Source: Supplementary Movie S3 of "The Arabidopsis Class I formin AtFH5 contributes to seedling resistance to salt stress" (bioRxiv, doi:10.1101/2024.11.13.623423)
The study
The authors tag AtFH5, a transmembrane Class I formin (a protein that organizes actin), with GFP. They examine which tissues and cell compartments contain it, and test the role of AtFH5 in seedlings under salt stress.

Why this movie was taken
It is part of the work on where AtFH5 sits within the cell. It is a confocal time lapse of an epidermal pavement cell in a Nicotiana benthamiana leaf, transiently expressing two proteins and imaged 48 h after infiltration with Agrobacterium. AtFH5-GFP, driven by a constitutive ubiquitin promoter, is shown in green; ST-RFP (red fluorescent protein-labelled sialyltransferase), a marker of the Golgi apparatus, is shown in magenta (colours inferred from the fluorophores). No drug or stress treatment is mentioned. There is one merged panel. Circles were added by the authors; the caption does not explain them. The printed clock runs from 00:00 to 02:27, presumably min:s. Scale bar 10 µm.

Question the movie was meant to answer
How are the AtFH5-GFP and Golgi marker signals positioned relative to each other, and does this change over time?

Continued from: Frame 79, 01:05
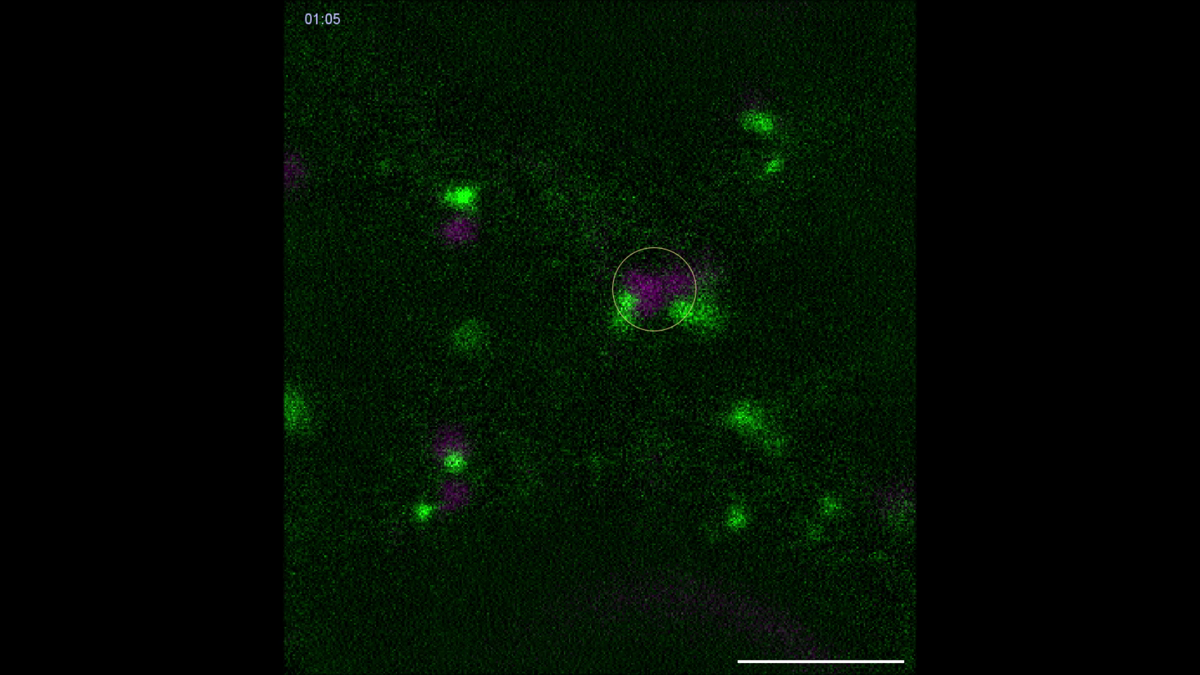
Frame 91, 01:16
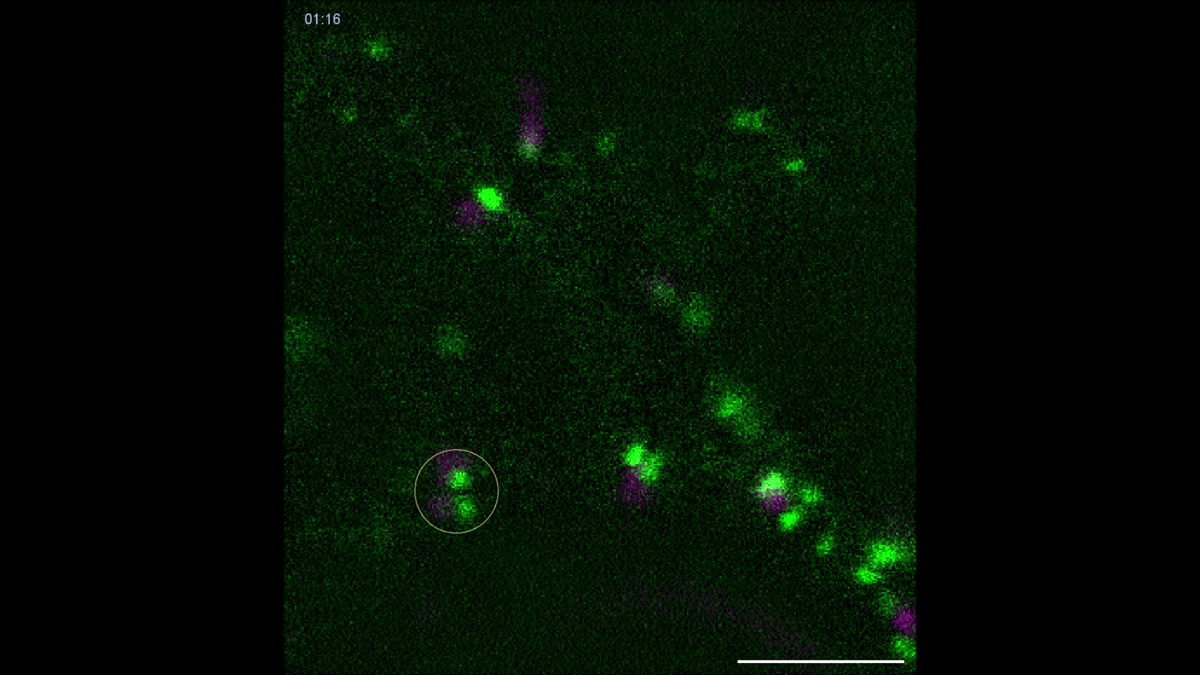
The cell has gathered AtFH5 compartments and Golgi bodies into a file running toward the lower right, probably along one actin bundle or cytoplasmic strand. The file was sparse at 01:10 and denser by 01:16. One Golgi body in it strongly overlaps AtFH5, though stacking in depth could do that.

A central Golgi body, if correctly matched, ran about 5 and then 7 µm, up to roughly 1.4 µm/s, with AtFH5 beside and then behind it. Long streaks, AtFH5 at 01:10 and ST-RFP at 01:16, are probably fast bodies smeared during scanning, although stretched tubules are possible.

The upper-right pair gives the steadiest association so far: its AtFH5 and Golgi centres stayed 1.2-1.8 µm apart in every sample from 00:20 to 01:10. Its bleached ST-RFP is barely visible by 01:16. The upper-left pair separated to nearly 4 µm and then rejoined at about 1.5 µm, so a lost contact can be restored; a flexible tether or a shared track would explain this. At the lower left, one AtFH5 punctum apparently swung beneath its Golgi body to the opposite side in two steps, while both bodies stayed nearby. That supports a mobile, TGN-like partner rather than a fixed Golgi domain.

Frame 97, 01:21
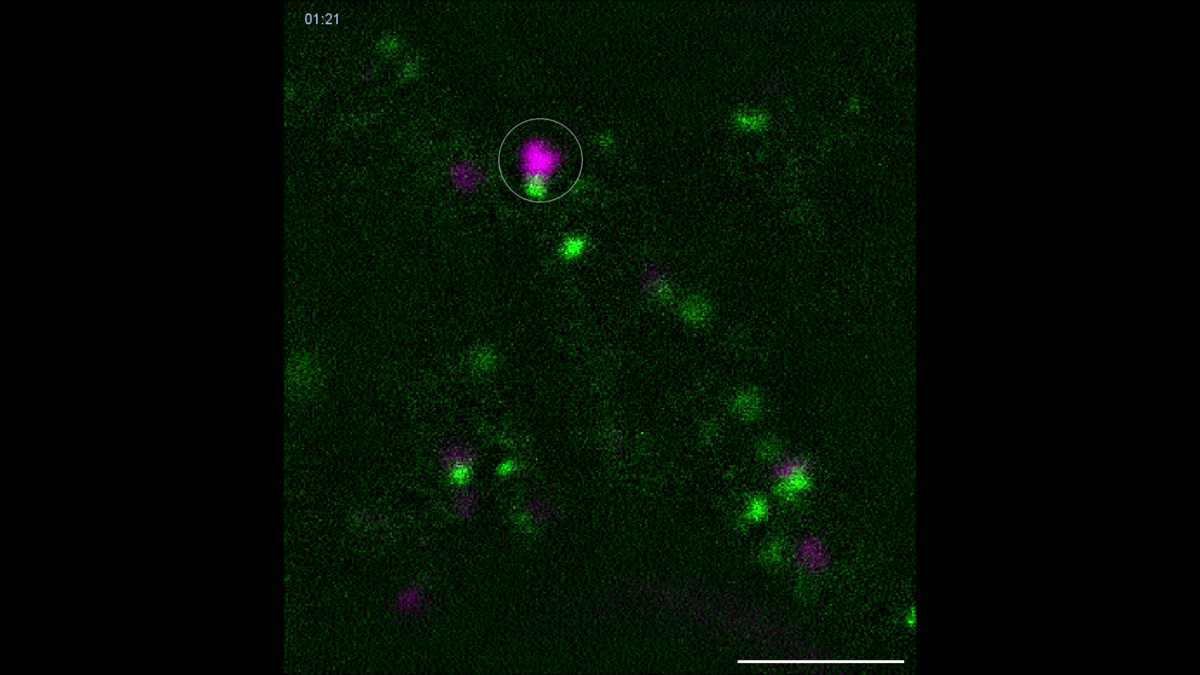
Some Golgi bodies keep their AtFH5 compartment while others lose theirs, so this interval again shows both durable and breakable association. Where the smeared ST-RFP body lay near the top, a compact, bright one now sits with AtFH5 on the same edge. If it is the same body, Golgi and punctum each moved roughly 2-3 µm the same way, favouring a tether. Its total ST-RFP is nearly three times greater, which smear alone cannot explain, so it came into focus or a less-bleached body replaced it.

The neighbouring pair that had rejoined has split: its Golgi body shifted about 2 µm while the only nearby bright punctum, if it is the same one, moved nearly 6 µm the other way. That weakens my flexible-tether idea there. At the upper right, the AtFH5 punctum stayed put while faint ST-RFP, probably its old partner, lies about 2.5 µm away. At the lower left, the upper Golgi body keeps its AtFH5 but the lower one has lost its partner.

The file has thinned at its far end, so it was a passing gathering, though a focus change could contribute. The faint pair midway along it barely moved, arguing against uniform streaming.

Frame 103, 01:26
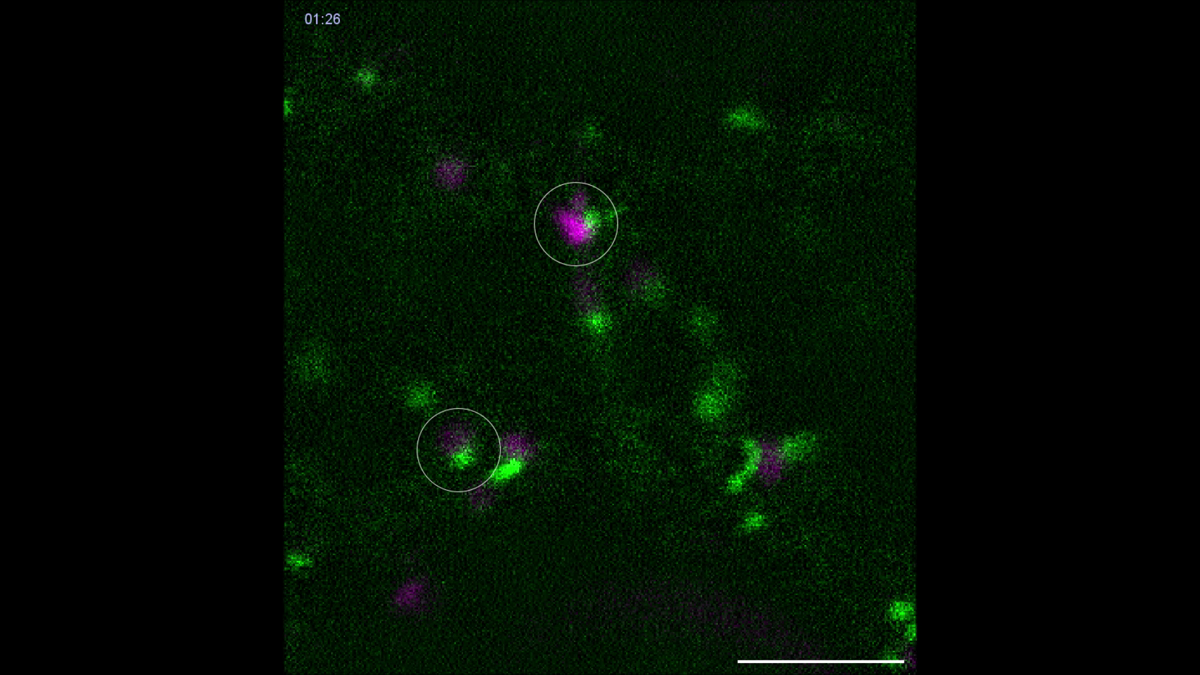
The brightest Golgi body is on the move again and still has AtFH5 at its rim, so its association probably survives transport even though the contact point shifts. It travelled about 4.4 µm, near 0.9 µm/s, while AtFH5 went from its leading edge to its flank. A mobile TGN-like partner or a turning stack would do this, but the free punctum that lay in its path could have replaced the original. That free punctum more likely ran about 4.7 µm ahead in the same direction, perhaps on the same actin track.

At the lower left, the circled pair shifted only about 1 µm and kept its arrangement. Beside it, a nearly stationary free punctum now touches a Golgi body that probably arrived from nearby, so Golgi can come to AtFH5 compartments.

At the lower right, AtFH5 flanks a Golgi body, curving along one side; this may be a stretched TGN-like compartment, adjoining puncta or motion smear. Two Golgi bodies at the left remain unpartnered.

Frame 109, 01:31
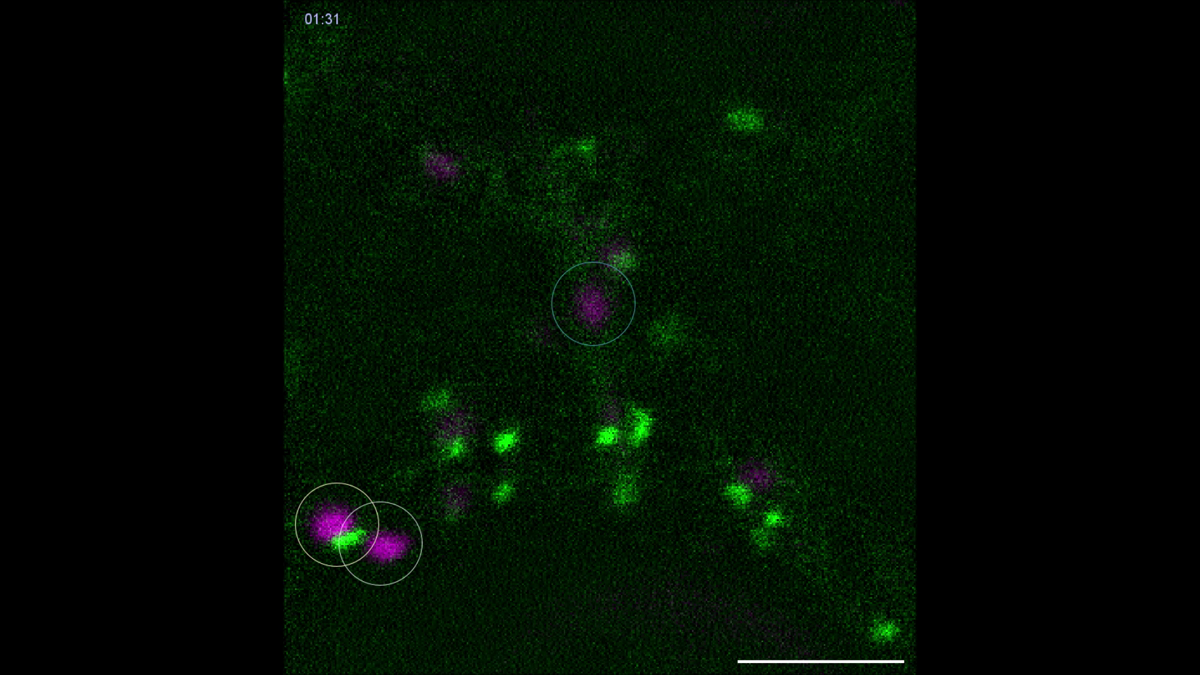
Some AtFH5 compartments stay with their Golgi body while others are left behind, so attachment varies even between neighbours. In the pair circled earlier at the lower left, both partners shifted about 0.6 µm and kept their arrangement. Beside it, the bright AtFH5 compartment remains within 2 µm but its Golgi body is gone, moved away or out of focus. That contact, made by a Golgi arriving at AtFH5, was therefore probably a visit.

At the lower right, the Golgi body moved about 1.2 µm and keeps one compact AtFH5 punctum. The curved AtFH5 signal has vanished, so it was a transient shape, smear or adjoining puncta.

The newly circled central Golgi body has no AtFH5. It may be the bright one after 5 µm, now with half its ST-RFP and stripped of its partner, or the faint one just below. If the former, that tether was breakable.

Further left, two bright Golgi bodies have appeared with AtFH5 wedged between them, probably a shared contact; their brightness beside bleached residents suggests they came from outside the imaged plane. The upper-right punctum stayed still and no longer has visible ST-RFP beside it, but bleaching could hide a Golgi partner there.

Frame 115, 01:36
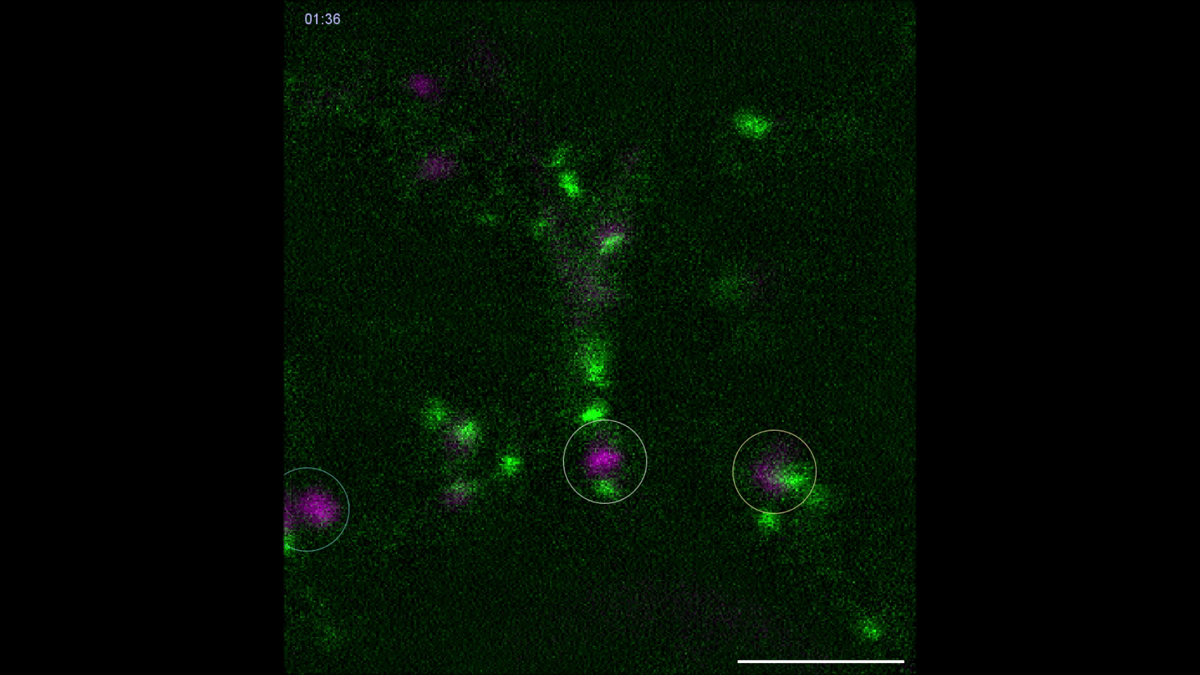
AtFH5 changes sides on two Golgi bodies that move 1 µm or less, strengthening the case for a mobile TGN-like partner. In the dim group left of centre, the upper body moved about 0.4 µm while its AtFH5 went from the lower edge to overlap on the upper side, a shift of about 1 µm. The lower body, unpartnered before, now has faint AtFH5 over its upper edge, a gain rather than a change of side. At the right, a Golgi body moved about 1 µm and AtFH5 changed sides; one free punctum stayed in place. Turning stacks or partner exchange remain possible.

A bright Golgi body now lies between two AtFH5 puncta below the centre. It may be the unpartnered body circled earlier, after about 9 µm at nearly 2 µm/s, or the faint body already there, now in focus. Above it, AtFH5 and diffuse ST-RFP form a file, probably along one strand. The faint pair at its upper end moved about 1 µm together.

The far-left bodies probably shifted toward the margin, and AtFH5 no longer lies wedged between them, so that shared contact was brief.

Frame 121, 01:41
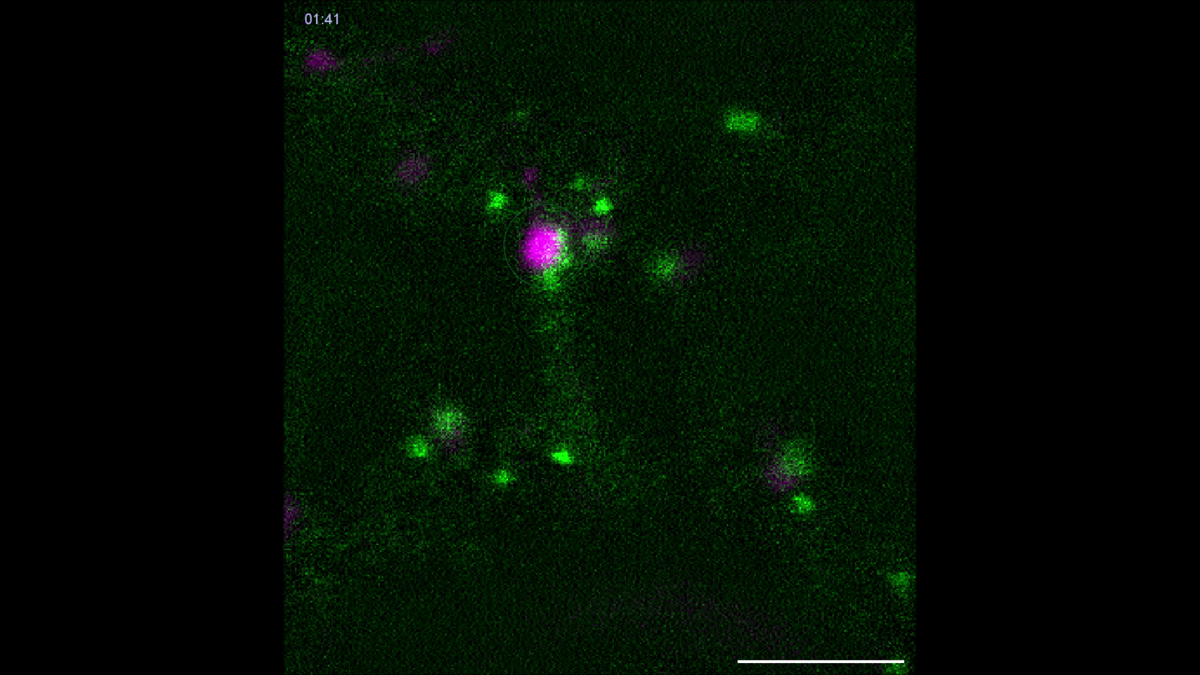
A very bright Golgi body has appeared at the upper end of the AtFH5 file, with AtFH5 along its flank and a faint AtFH5 trail behind it. If it is the one previously between two puncta, it covered about 13 µm at 2.6 µm/s, but it carries about three times that body's ST-RFP, which makes this match unlikely. It more probably rose into the imaged plane near the diffuse ST-RFP about 4 µm away, with a signal not yet bleached like the residents'. The trail may be carriers following one strand, or a stretched or smeared compartment. The body below has left its place, and a bright AtFH5 punctum remains nearby without it.

The faint pair to the right gives better evidence for a tether: both partners moved some 4-5 µm the same way, with AtFH5 still leading. The pair beside the bright Golgi shifted only about 1 µm and kept its arrangement, so association persists both in transit and at rest.

At the upper left, one unpartnered Golgi body probably ran about 6 µm and the other moved 1.4 µm, so an AtFH5 partner is not required for movement.

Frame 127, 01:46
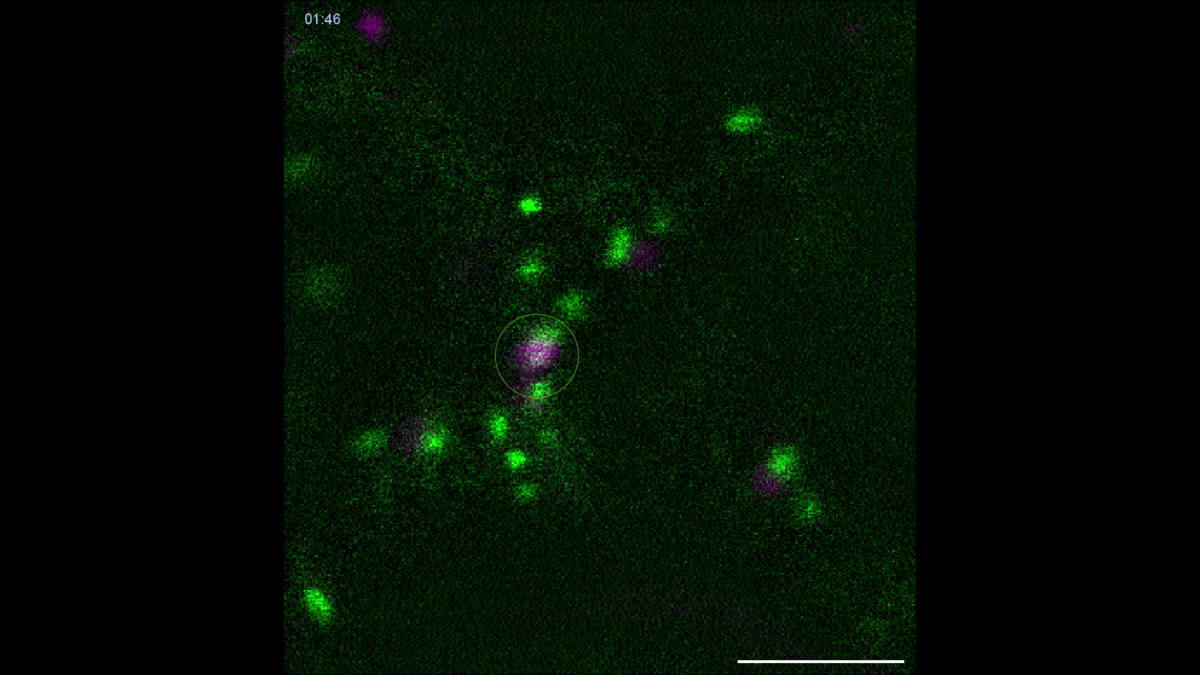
The cell has drawn Golgi bodies and AtFH5 compartments into a denser file where the faint trail lay, consistent with one strand, probably actin-rich, carrying both. Several separate AtFH5 puncta now occupy it, so the trail may have been out-of-focus or moving carriers rather than one stretched tubule. If the circled Golgi is the bright one from 5 s ago, it reversed and ran about 6 µm at 1.3 µm/s. Its ST-RFP is much dimmer, so focus changed or it is a different body. AtFH5 overlaps its upper edge, and a second AtFH5-ST-RFP contact lies just below.

The pair that moved together before probably did so again, each partner travelling about 3 µm with AtFH5 still leading, which strengthens the case for a tether. At the lower left, AtFH5 swung from above its Golgi to beside it as both moved, so contact can persist while its position shifts. The lower-right pair moved only about 0.8 µm, and the upper-right free punctum remained still, again arguing against bulk streaming.

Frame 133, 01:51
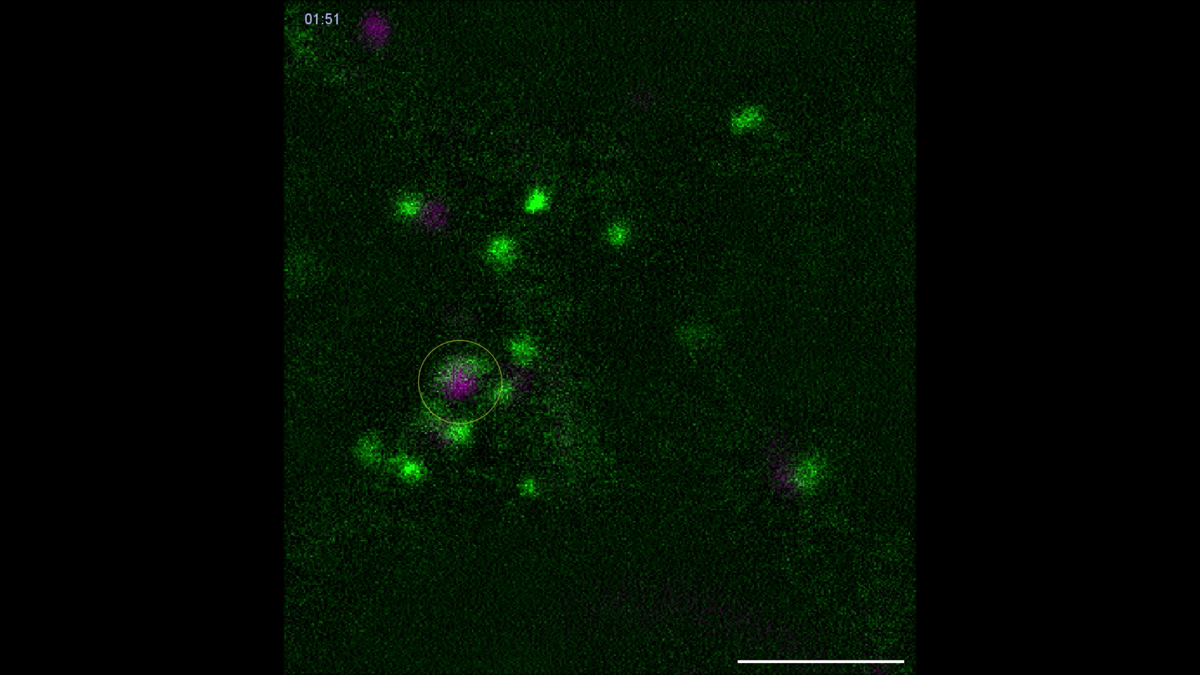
The circled Golgi body appears to carry its AtFH5 compartment along a cytoplasmic path, again favouring a tether over a chance encounter. It moved about 5 µm toward the lower left, near 1 µm/s, and AtFH5 stayed over its upper edge, now more like a cap. The contact just below it may have gone along on the same actin track: a similarly arranged pair lies just below it again. That pair could equally be the one already at the lower left, shifted about 1.5 µm.

The file has dispersed, so the strand probably held those bodies only in passing. On its upper right, one AtFH5 punctum remains within 1 µm of its former place but its Golgi has gone. A similarly arranged pair has appeared at the upper left; one run there would need about 13 µm in 5 s, so partner loss is at least as likely, weakening the tether case there.

At the lower right, Golgi and AtFH5 shifted 1-1.6 µm together, while the upper-right free punctum and unpartnered top Golgi barely moved.

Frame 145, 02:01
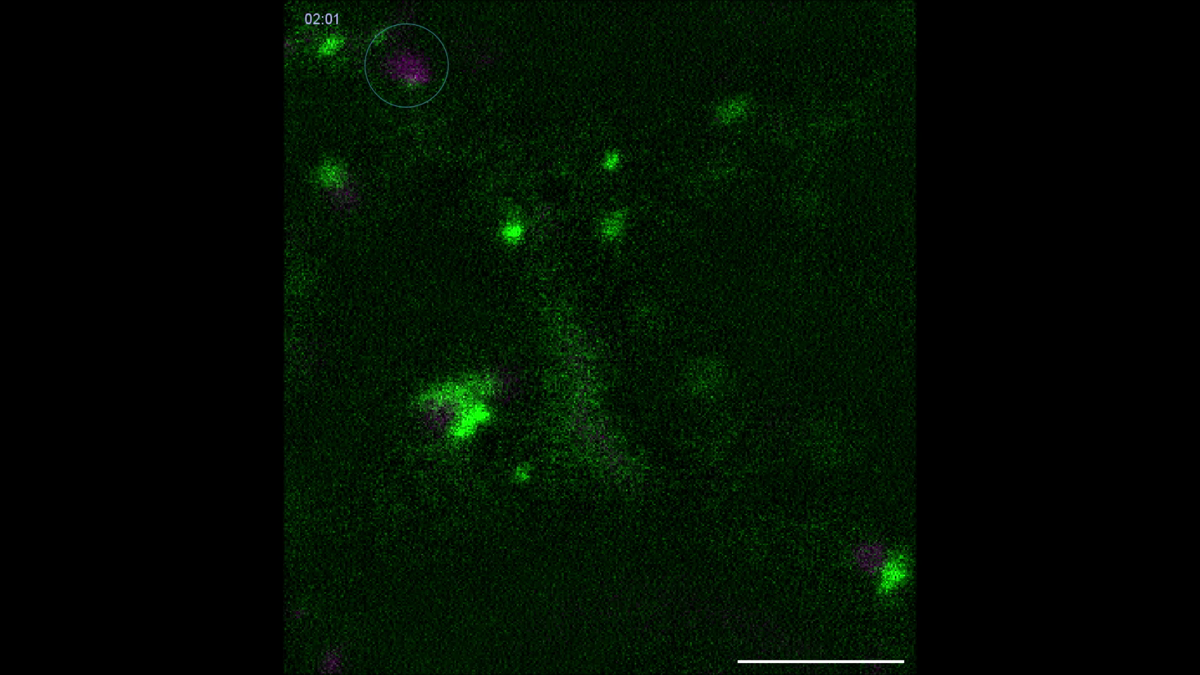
AtFH5 compartments have gathered into a dense cluster around Golgi at the left of centre, more likely by docking together than by fusing. By 01:56 several puncta had given way to an elongated patch overlapping ST-RFP. By 02:01 AtFH5 wraps two sides of a dim Golgi body, with another faint one beside it. The bright punctum just below stayed put, then vanished, either joining them or leaving focus. A continuous compartment, motion smear or overlap in depth could look similar.

At the upper left, a pair moved some 5 µm together over 10 s while AtFH5 shifted from its leading side to above it, good evidence for a mobile tether. The lower-right pair may have run about 7 µm in the last 5 s, but could be a replacement.

A diffuse AtFH5 band about 13 µm long, later with ST-RFP, probably marks a slightly out-of-focus strand. The circled Golgi overlaps a little AtFH5; its origin is uncertain. The upper-right free punctum barely moved.

